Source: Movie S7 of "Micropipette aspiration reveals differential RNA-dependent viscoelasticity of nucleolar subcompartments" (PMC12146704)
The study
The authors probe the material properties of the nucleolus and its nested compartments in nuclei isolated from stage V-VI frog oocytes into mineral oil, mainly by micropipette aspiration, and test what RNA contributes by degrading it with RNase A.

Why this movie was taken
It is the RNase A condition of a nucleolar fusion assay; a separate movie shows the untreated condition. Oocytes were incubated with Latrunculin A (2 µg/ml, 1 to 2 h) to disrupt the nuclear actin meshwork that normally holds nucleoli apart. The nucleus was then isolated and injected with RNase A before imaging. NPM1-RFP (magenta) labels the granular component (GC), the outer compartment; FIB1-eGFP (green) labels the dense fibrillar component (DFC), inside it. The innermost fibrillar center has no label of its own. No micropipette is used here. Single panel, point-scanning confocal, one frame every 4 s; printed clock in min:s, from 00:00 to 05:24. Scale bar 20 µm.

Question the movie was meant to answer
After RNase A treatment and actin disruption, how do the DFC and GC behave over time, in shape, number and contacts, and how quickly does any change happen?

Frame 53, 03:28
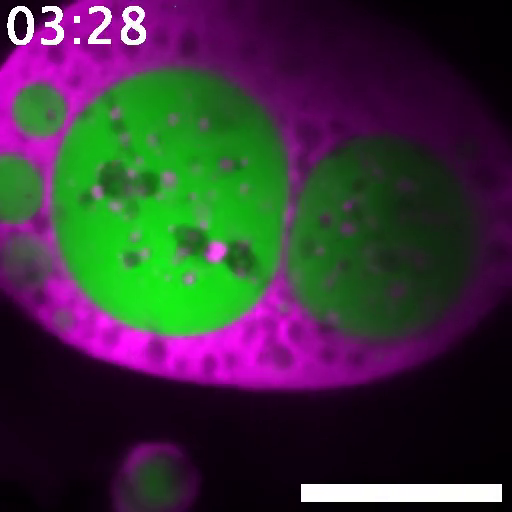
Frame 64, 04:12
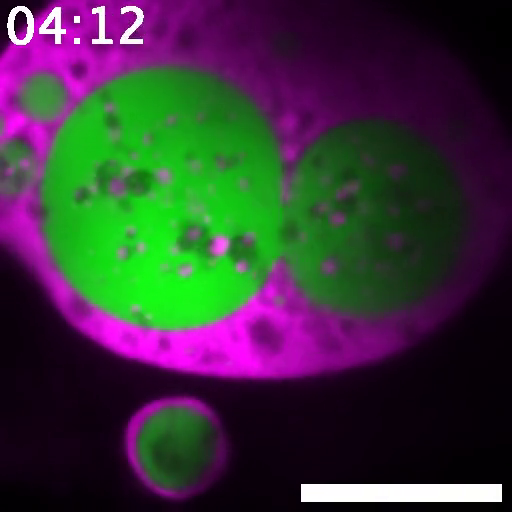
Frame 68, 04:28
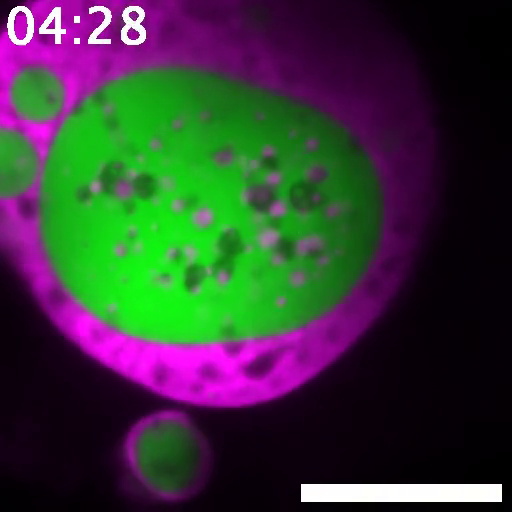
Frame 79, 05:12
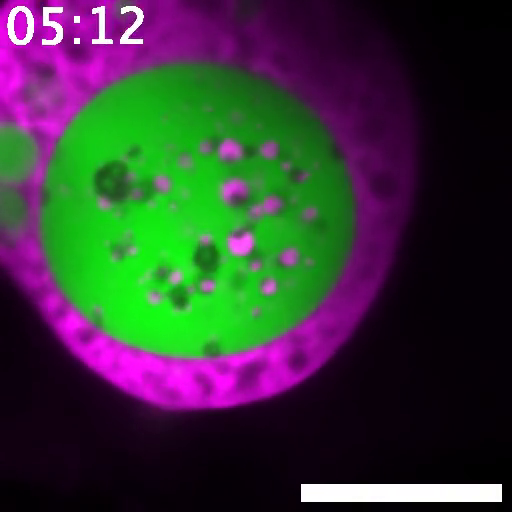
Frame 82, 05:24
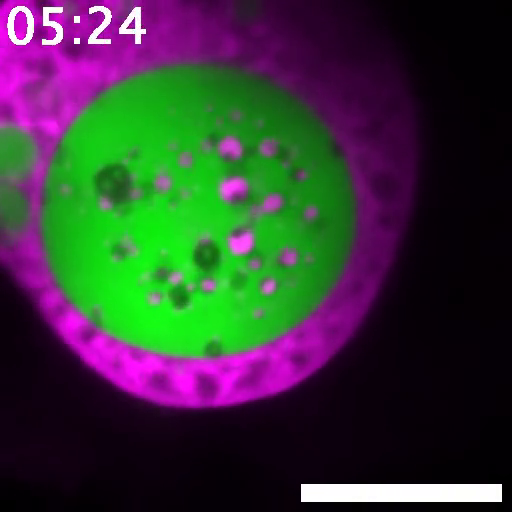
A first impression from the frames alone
A void a few µm long stays stretched longer than the 31 µm DFC takes to round, suggesting the void-GC interface has far weaker tension than the DFC-GC interface. Seen: at 04:28 the last DFC fusion leaves a GC void as a slanted teardrop. It is still clearly elongated at 04:36, 04:44, 04:56 and 05:04, and becomes indistinct only near 05:12 to 05:24. The much larger DFC beside it loses most of its elongation by about 04:48. Established: a droplet's shape relaxes over a time that grows with its size and falls with tension divided by viscosity, so at equal tension the smaller object should round much sooner. Inference: both objects sit in the same GC, so GC viscosity alone cannot explain the order. The void interface may have a tension roughly ten times lower or more, or the GC may hold elastic strain, or slow GC retraction may keep stretching the void. The void stretched at 02:08 to 02:16 looks rounder by 02:28 to 02:36, so the effect may differ between voids. The notes record the stretching but not this mismatch, which could give relative tensions without a pipette.

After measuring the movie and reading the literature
A small void rounds slower than its neighbour
After a large inner compartment of an RNase-treated frog nucleolus fused and rounded up with a time constant of about 10 seconds, a void one tenth its size in the shell beside it still looked stretched about 40 seconds later; one flat optical section cannot say why.

The decisive test, 3D shape over time, cannot be run: this is one optical plane. Void content and GC properties after RNase are also unmeasured. Everything about tension is therefore inference.

What is seen: in 1 of 1 void beside the last fusion, the small void stays stretched longer than the huge dense fibrillar component (DFC). The DFC goes from aspect ratio 1.55 to 1.10 in 28 s, time constant near 10 s. The void, radius about 1.6 µm, is still 1.9 at 05:04 and decays over roughly 46-118 s depending on measure and window.

I then followed every void long enough to track. Six of 13 start clearly elongated; all six take 16 s or more to lose half of it, but two do so in 16-24 s, one fits 13-15 s, and one becomes longer instead. So slowness repeats in this nucleolus, but not as one common time.

Two parts of the original account fail. The fusion was not seen to stretch the void: it appears in the plane from small patches, grows in section, then shrinks. Its fading after 05:08 is focus loss, not rounding. A section through a tilted, lobed or merging object is a serious rival.

Could flow hold it stretched? In the plane, probably not: residual strain resembles quiet frames and is misaligned. At equal tension such a void should relax in about a second.

The paper makes a slow void unsurprising. It estimates 1.7 µN/m for GC-nucleoplasm against 6.3 for the RNase-treated inner interface, though the latter rests on four samples, one no higher than untreated GC. Its untreated GC values predict 43-59 s for this void, and an untreated GC plug rounds in about 35 s. The odd partner is the fast DFC, whose speed the authors say their values do not explain. A literal one-viscosity reading gives a tension ratio of a few percent or less, well beyond the paper's 0.27; one section of one paired void cannot carry that.

In the untreated movie large voids are nearly round, but it is far slower and quieter, so no RNase effect is claimed.

The nearest paper opened is the source itself. What remains new is only the slow rounding of GC voids here: no mention of it in the text, figures and appendix pages examined, nor in ten searches at title and abstract level. A modest new case of a known kind.

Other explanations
1. 3D shape, or a cluster of adhering or merging voids seen in section (35%). For: section area rises then falls, corners and lobes, two patches near the origin, a two-lobed earlier void, spread of apparent times. Against: one smooth outline (solidity 0.94-0.97) with stable AR at three thresholds from 04:32 to 05:00. 
2. Elastic or yield-stress GC, or a skin on the void (12%). For: one void stayed near 1.6 for 36 s in a quiet interval. Against: untreated GC is reported Newtonian beyond 10 s; 2 of 6 voids do round; the DFC rounds in the same GC. 
3. Continuing GC flow (5%). Against: in-plane strain near noise and misaligned. For: one void did elongate (frames 60-67); out-of-plane flow is untested. 
4. Compression, blur or saturation (3%). Against: threshold-stable AR; 2-6% of lower-GC window pixels saturated in red.

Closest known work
Nearest: PMC12146704 (opened), the source. Same: fast RNase DFC rounding, both interface tensions, unexplained speed of DFC fusion. Left as new: only the slow rounding of voids in the GC of this movie. 
PMC8514506 (opened, passages): fusion time can depart from viscosity/tension through shear relaxation; differs: single in vitro droplets, no voids in the passages read. 
PMC11089468 (opened, passages): RNA-dependent nucleolar viscoelasticity; no void relaxation in the passages read. 
PMC6879204 (abstract opening only): human nucleolar surface and coalescence, not inclusions.

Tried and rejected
First green threshold merged the DFC with neighbours, replaced. Final fading as rounding: rejected, focus loss. Same void as before the fusion: rejected, that one drifts left and shrinks. Sustained in-plane strain: disfavoured by a coarse 2D flow estimate. S6 versus S7 roundness as an RNase effect: not claimed. All-void test: supports slowness relative to equal tension, but not one common slow time.

